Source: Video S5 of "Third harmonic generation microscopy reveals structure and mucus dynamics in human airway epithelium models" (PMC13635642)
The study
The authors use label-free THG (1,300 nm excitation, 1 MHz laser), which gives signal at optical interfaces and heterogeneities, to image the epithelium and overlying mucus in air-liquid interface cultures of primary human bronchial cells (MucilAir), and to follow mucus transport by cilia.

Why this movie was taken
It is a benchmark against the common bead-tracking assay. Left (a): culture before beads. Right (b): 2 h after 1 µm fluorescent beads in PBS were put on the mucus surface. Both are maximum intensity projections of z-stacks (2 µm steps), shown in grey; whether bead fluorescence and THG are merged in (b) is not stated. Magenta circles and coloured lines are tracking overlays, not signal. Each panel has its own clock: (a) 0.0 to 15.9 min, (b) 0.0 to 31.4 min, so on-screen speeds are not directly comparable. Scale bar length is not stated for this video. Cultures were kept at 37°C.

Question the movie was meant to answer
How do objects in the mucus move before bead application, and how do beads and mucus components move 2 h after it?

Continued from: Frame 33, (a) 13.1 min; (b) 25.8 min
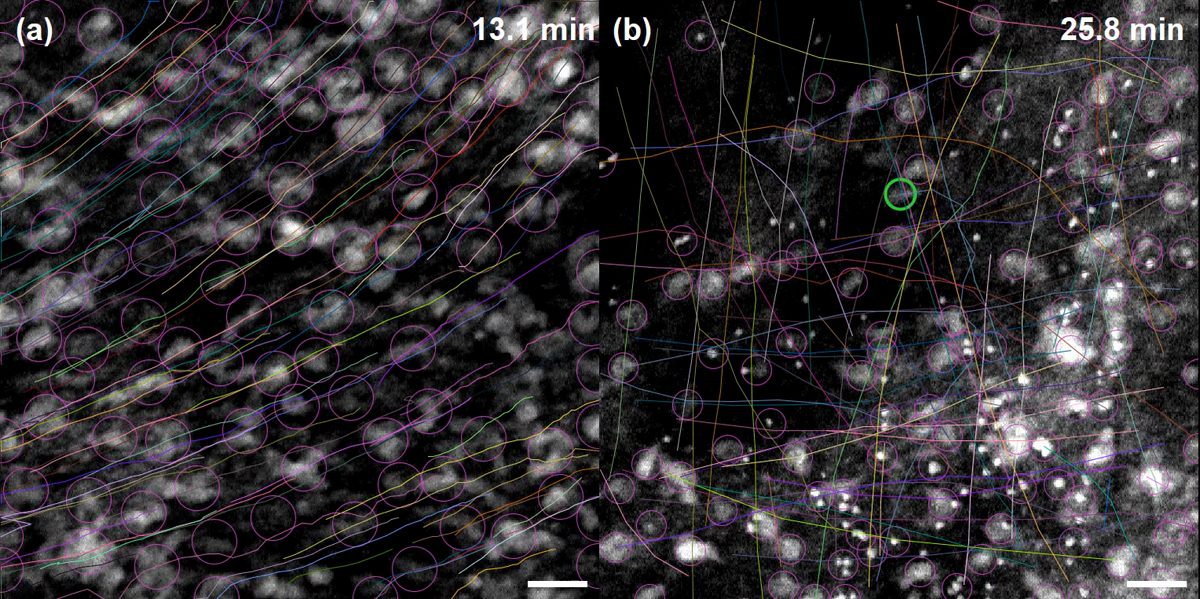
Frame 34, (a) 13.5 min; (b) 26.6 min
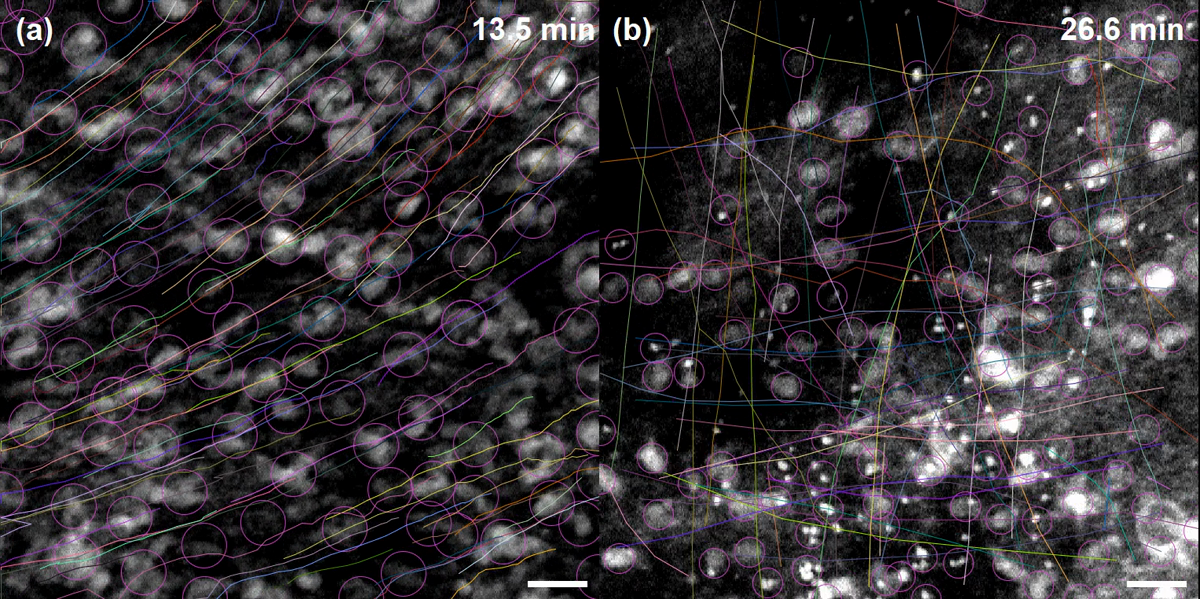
Before beads, the cilia still carry the mucus contents as one sheet, about a fifth of a scale bar in 0.4 min. Its upstream part now heads some 10° more steeply than a few minutes ago, so the path is slowly bending.

Two hours after beads, the loaded mucus patch moves as a connected layer with speed graded through its core as well as its edge. Clumps furthest from the slow margin cover about 1.3 scale bars in 0.8 min, the two very bright clumps about 1.1 to 1.2, and the row of native bodies about one. The slope is gentle, so the two clumps keep nearly the same offset. Varying ciliary drive or height across the current would explain this better than a rigid core sheared at its side.

Single beads still move diagonally across it, at about 0.6 scale bars.

One bright clump dims until separate beads show within its haze, while the other changes outline. Both probably turn or shift in depth, though slight loosening is possible.

A large ring-like body, nearly a scale bar across, enters behind; THG's sensitivity to interfaces could explain its rim, but its identity is unclear.

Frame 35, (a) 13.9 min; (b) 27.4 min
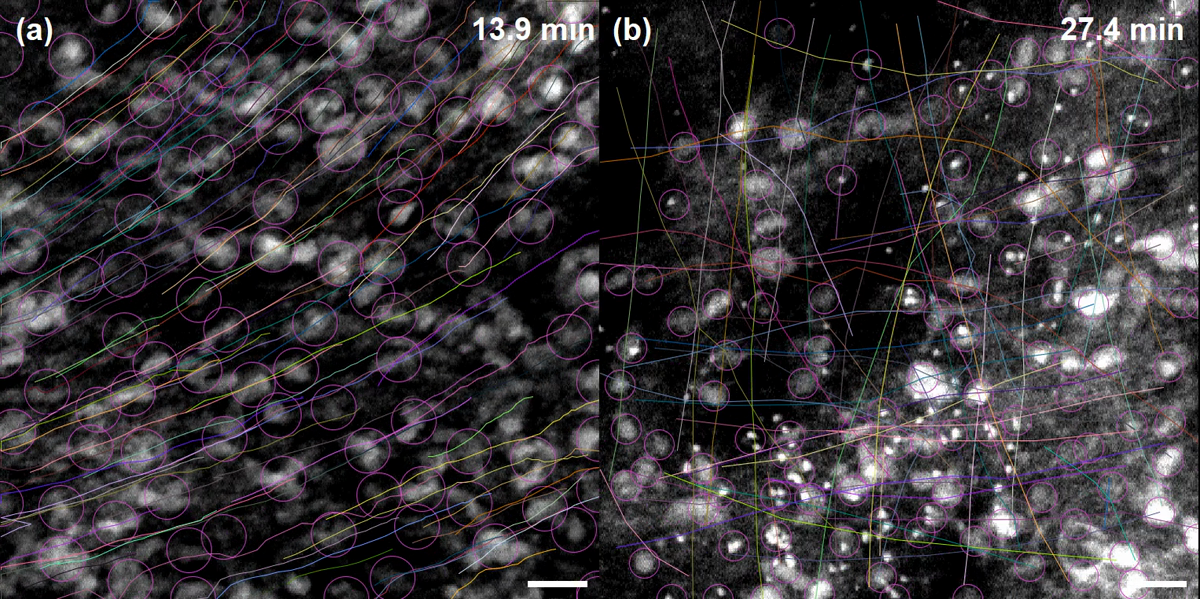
Before beads, the cilia carry the mucus contents onward as one sheet, about a fifth of a scale bar in 0.4 min, with neighbours still together.

Two hours after beads, the loaded patch still moves as one connected layer, with speeds rising from about 1.0 scale bar in 0.8 min nearer the slow margin to about 1.25 furthest across. Its heading is almost uniform across that width, so the sideways mucus does not fan out. The marginal bead and faint body that veer toward the slow margin, covering only about 0.6 to 0.8, match the second current instead. Many single beads share that diagonal path inside the patch, about 55° from the mucus heading. The difference in direction therefore probably lies between layers rather than in gradually changing ciliary beat beneath one.

Two clumps in the core dim to haze and beads while several paler bodies brighten. Opposite changes within one patch suit turning or depth shifts better than general bleaching. The ring-like body travels with the mucus and keeps its rim, which makes a real shell or hollow clump likelier than a passing view.

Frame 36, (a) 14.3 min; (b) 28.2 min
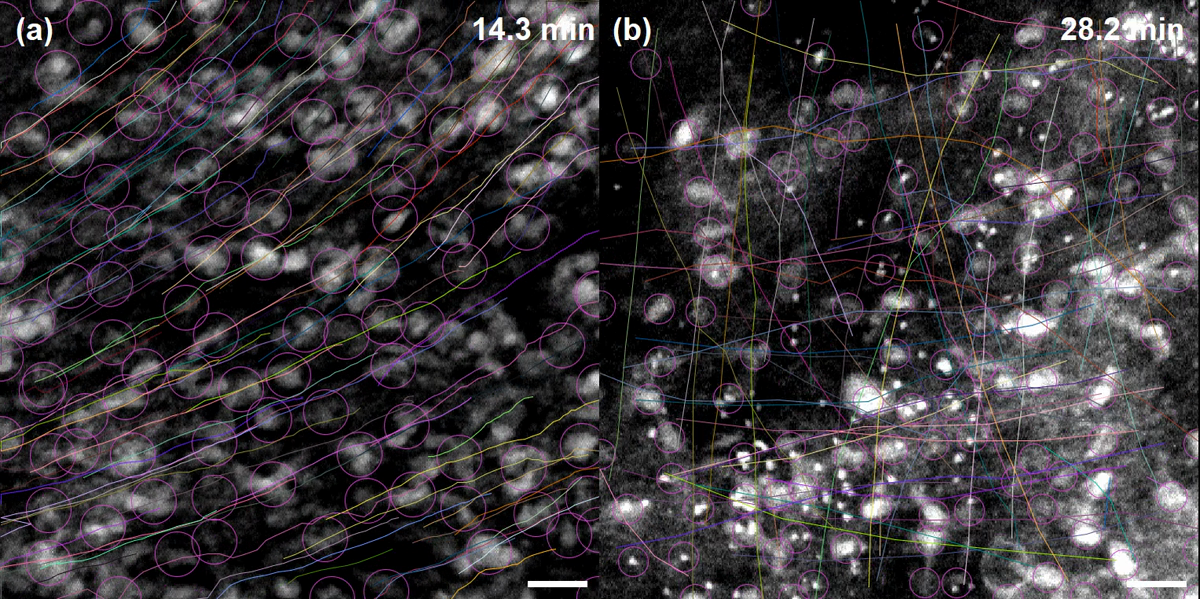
Before beads, the cilia carry the mucus contents onward as one sheet, about a fifth of a scale bar in 0.4 min, still faster downstream than upstream.

Two hours after beads, the loaded mucus still travels as a connected layer with a broad, gentle speed gradient. In 0.8 min the native row covers about 0.9 to 1.0 scale bars, the two brightest clumps about 1.0 to 1.1, and clumps furthest from the slow margin up to about 1.3, all on nearly the same heading. Ciliary drive, or height in the layer, probably varies across the current. Single beads of the second current cover about 0.7 on their diagonal, nearing the mucus in speed but not in direction.

Behind the leading clumps, an oblique streak of haze now joins bright material, possibly a mucus strand with trapped debris. One clump again resolves into separate beads as it advances, consistent with turning or a depth shift, though loosening remains possible. The ring-like body is still recognisable as it moves along, so its outline has lasted through more than one step.

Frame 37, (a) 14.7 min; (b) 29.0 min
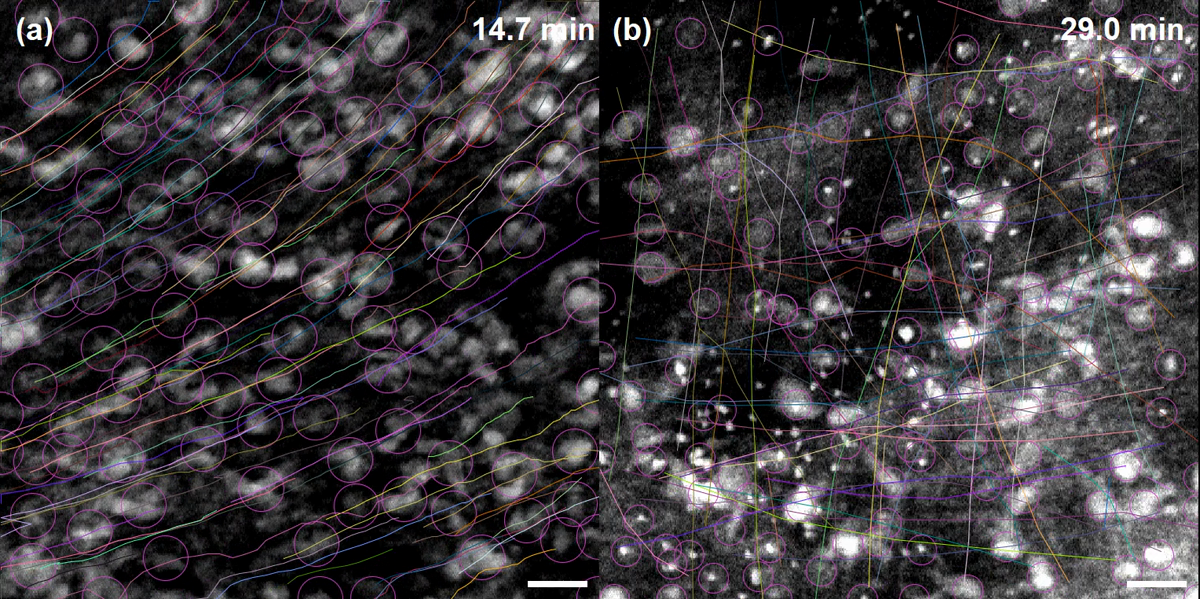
Before beads, the cilia carry the mucus contents onward as one sheet, about a fifth of a scale bar in 0.4 min, without neighbours rearranging.

Two hours after beads, the loaded mucus keeps its graded flow. In 0.8 min, a body near the slow margin covers about 0.9 scale bars, the native row about 1.0, the two leading bright clumps about 1.1 to 1.2, and clumps furthest from that margin about 1.3. The pattern persists as cargo passes, which again points to local ciliary drive or layer height. One leading clump fades to a pale body while the other stays bright at similar speed, so its dimming does not mark release from the stream.

The oblique hazy streak now extends as a longer band of clumps, supporting a mucus strand with trapped material. One compact bead cluster is missing from the mucus path, and a similar one lies diagonally toward the slow margin. That is where the second, bead-rich current would carry it, since other beads make the same diagonal step of about 0.9 scale bars. It is probably in the separate layer, though its identity is not certain.

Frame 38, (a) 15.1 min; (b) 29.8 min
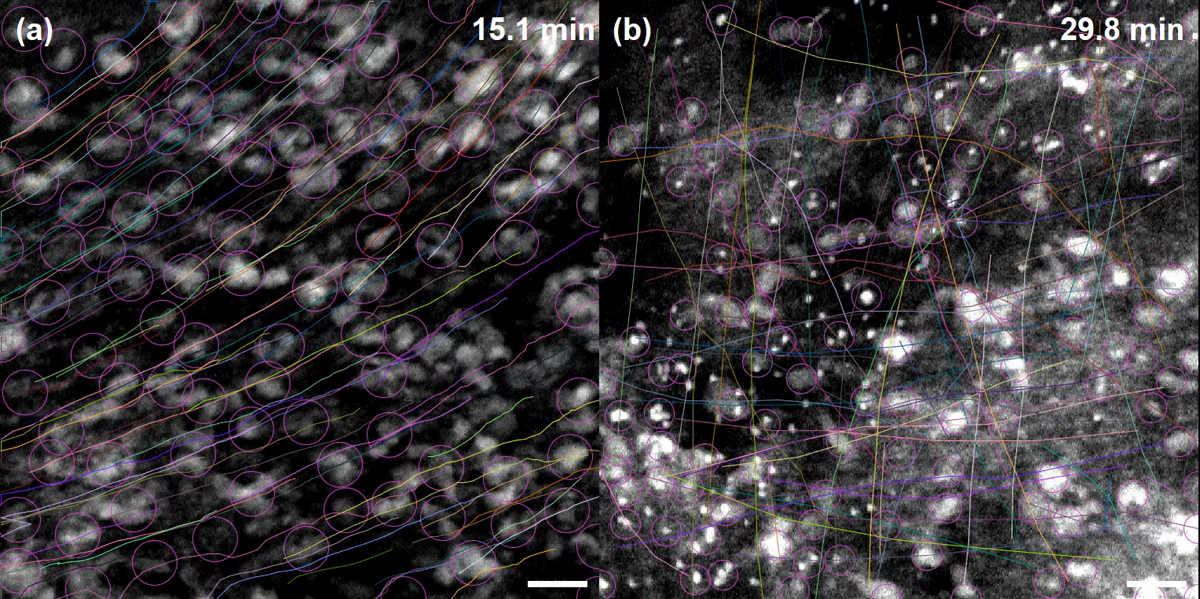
Before beads, the cilia carry the mucus contents onward as one sheet, about a fifth of a scale bar in 0.4 min and up to 0.3 downstream, with no visible rearrangement of neighbours.

Two hours after beads, the loaded mucus keeps its graded flow, now about 0.9 scale bars in 0.8 min near the slow margin, 1.1 to 1.2 in the middle and 1.2 to 1.3 furthest across. The oblique band of clumps advances without breaking up, as expected of material held in mucus, while several members brighten or dim. A leading clump at its tip fades to pale bodies that stay in the stream, so fading again does not mean release.

The compact bead cluster is again missing from the mucus path, with a similar one displaced diagonally toward the slow margin. Other single beads make the same diagonal step, nearly one scale bar, so this second current is no stray. It carries almost only beads, probably at another height and only loosely coupled to the mucus.

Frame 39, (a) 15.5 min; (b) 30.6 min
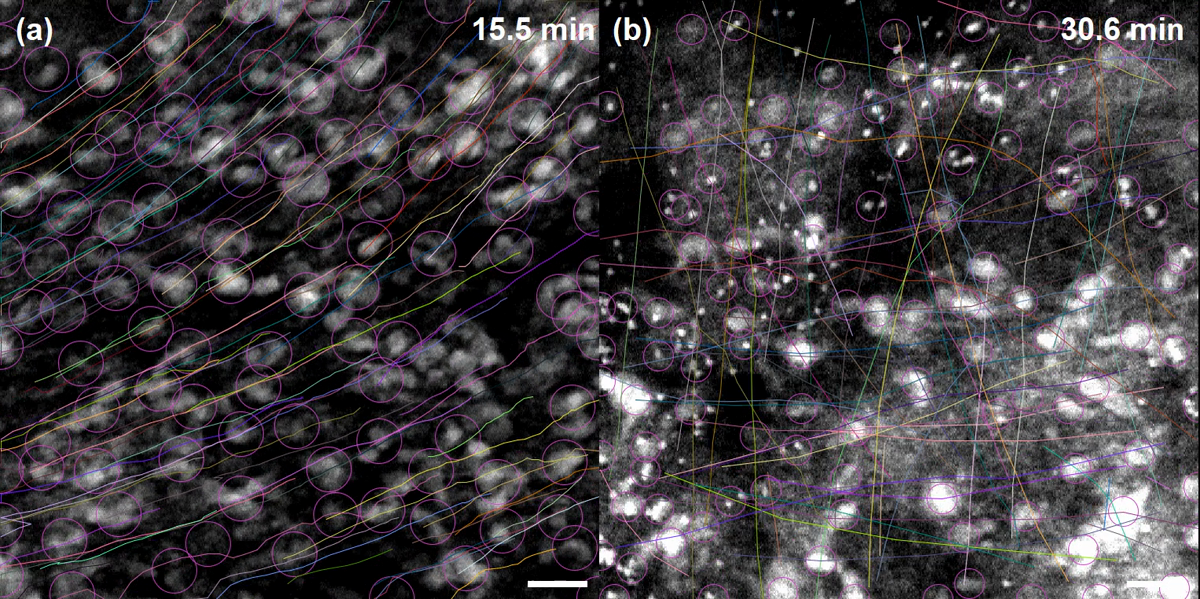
Before beads, the cilia carry the mucus contents onward as one sheet, about 0.15 to 0.3 of a scale bar in 0.4 min, with no visible rearrangement of neighbours.

Two hours after beads, the whole sideways stream appears to speed up. Between these two frames, bodies nearer the former slow margin cover about 1.5 to 1.7 scale bars and those furthest across about 1.7 to 1.9, against roughly 0.9 to 1.3 before. Every lane gains by nearly the same factor, almost half, and pairs of clumps keep their offsets. The bead current on its different heading also makes a longer step, by a third to a half. Layers so loosely coupled would be unlikely to accelerate together, so an uneven interval between frames is the simplest explanation, although a sudden pull on the whole surface cannot be excluded. The unbeaded panel is a separate recording and cannot test this.

A very bright, extended mass enters with broader haze, probably denser mucus with trapped debris and beads. The crowding now makes single beads hard to follow, so the second current is less certain than before.

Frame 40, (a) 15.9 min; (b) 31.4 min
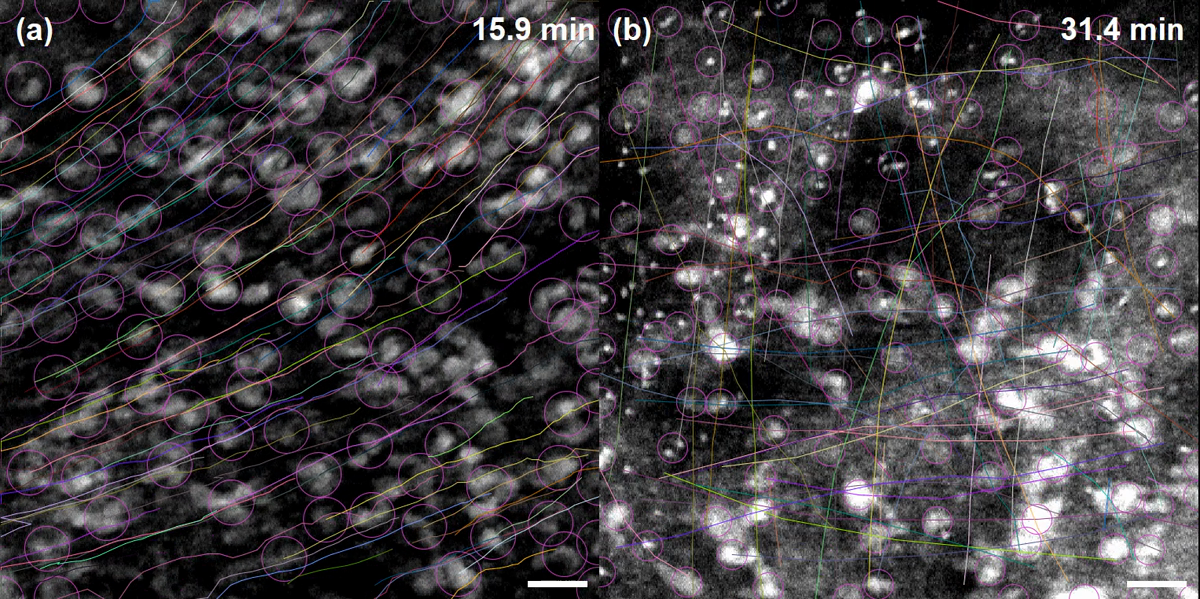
Before beads, the cilia carry the mucus contents onward as one sheet, about 0.15 to 0.3 of a scale bar in 0.4 min. Over the record it has nearly doubled its speed and come to move faster downstream than upstream.

Two hours after beads, the sideways stream falls back most of the way to its earlier pace. In 0.8 min, beads and bodies near the former slow margin cover about 1.1 to 1.2 scale bars, and bright clumps further across about 1.3 to 1.4. The jump lasted one step in every lane, as an uneven frame interval would produce. The gradient persists, neighbouring clumps keep their offsets, and the heading has swung back close to where it was at 22 min. Haze and dense material spread inward with the beads trapped in them.

Over the whole record, the unbeaded site keeps one broadly steady direction. This site instead has two overlapping currents, each turning and changing speed, which explains much of its track crossing. A PBS layer carrying beads apart from the mucus gel would fit, but bead application, PBS or a different site could each account for the contrast; the movie cannot separate them.

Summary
Multiciliated cells propel the mucus gel above the epithelium; cilia are not visible here, so their role is inferred from cargo motion. Before beads (0.0–15.9 min), native bodies, probably shed cells, debris or mucus clumps, travelled in gentle, nearly parallel arcs, with neighbours staying together. Their pace rose from roughly a quarter of a scale bar per minute to about half by 8–11 min, then changed little. Downstream bodies came to move up to twice as fast as upstream ones, so the sheet stretched along its path. The same bodies brightened about 2.5-fold in the first 6 min, which explains much of the apparent filling of the field.

Two hours after beads, two intermingled currents were present from the start, about 30° apart, at about 0.65 and 1.1 scale bars per minute; both quickened by 12 min and both carried beads and native bodies. From about 13 to 17 min the slower one swung sideways, bringing a hazy, bead-rich mass, and dominated by 20.1 min at mostly 0.8 to 1.6 scale bars per minute, graded across its width. The other slowed to about 0.4 scale bars per minute by 18–21 min and went on crossing through the haze, almost entirely as beads, turning and quickening later. A brief jump at 30.6 min appeared in both and is probably uneven frame timing.

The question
The movie answers this partly. Before beads, native bodies move as one coherent sheet of broadly steady direction that speeds up (all of panel a). Two hours after beads, beads and native bodies that share a current move alike (clearest at 0–12.1 min). From about 17 min many beads follow a separate course from the mucus with its native bodies, so beads and native contents do not always report the same transport. The two currents and their turns explain much of the track crossing; some linking errors may remain. If the scale bars match, flow after beads is roughly two to four times faster, except for the slowed bead current. One site per condition cannot show whether beads, PBS or location caused these differences.

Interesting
1. Two currents interpenetrated and crossed, at times nearly at right angles, without merging. I am confident of the two currents up to about 29 min; crowding hides them later. Layers at different heights are likely but not shown, because the projection removes depth. In another recording of this study, bodies at different heights moved at different speeds in one direction. Tracking each z-plane, with the cilia filmed below at high speed, would test this and show which layer holds the beads.

2. The speed gradient across the sideways current persisted while its cargo changed (21.7–31.4 min), and its heading swung about 20° and back at every position. Local ciliary drive or height probably sets speed, while the layer turns as one connected sheet; I am moderately sure. Mapping beat frequency and direction against mucus speed would test it. Swirls of many sizes coexist in such cultures [PMC5799192], so wide-field imaging could show whether this site lies near the edge of one.

3. The unbeaded sheet doubled its speed, at first while its bodies brightened. A rise of the sampled depth into faster mucus, warming or stronger beating could each contribute; the cause is a guess. Holding focus on the epithelium while recording beat frequency would separate them. After beads, crowding increased strongly by 28.2 min without sustained slowing, so ciliary drive may tolerate this load.

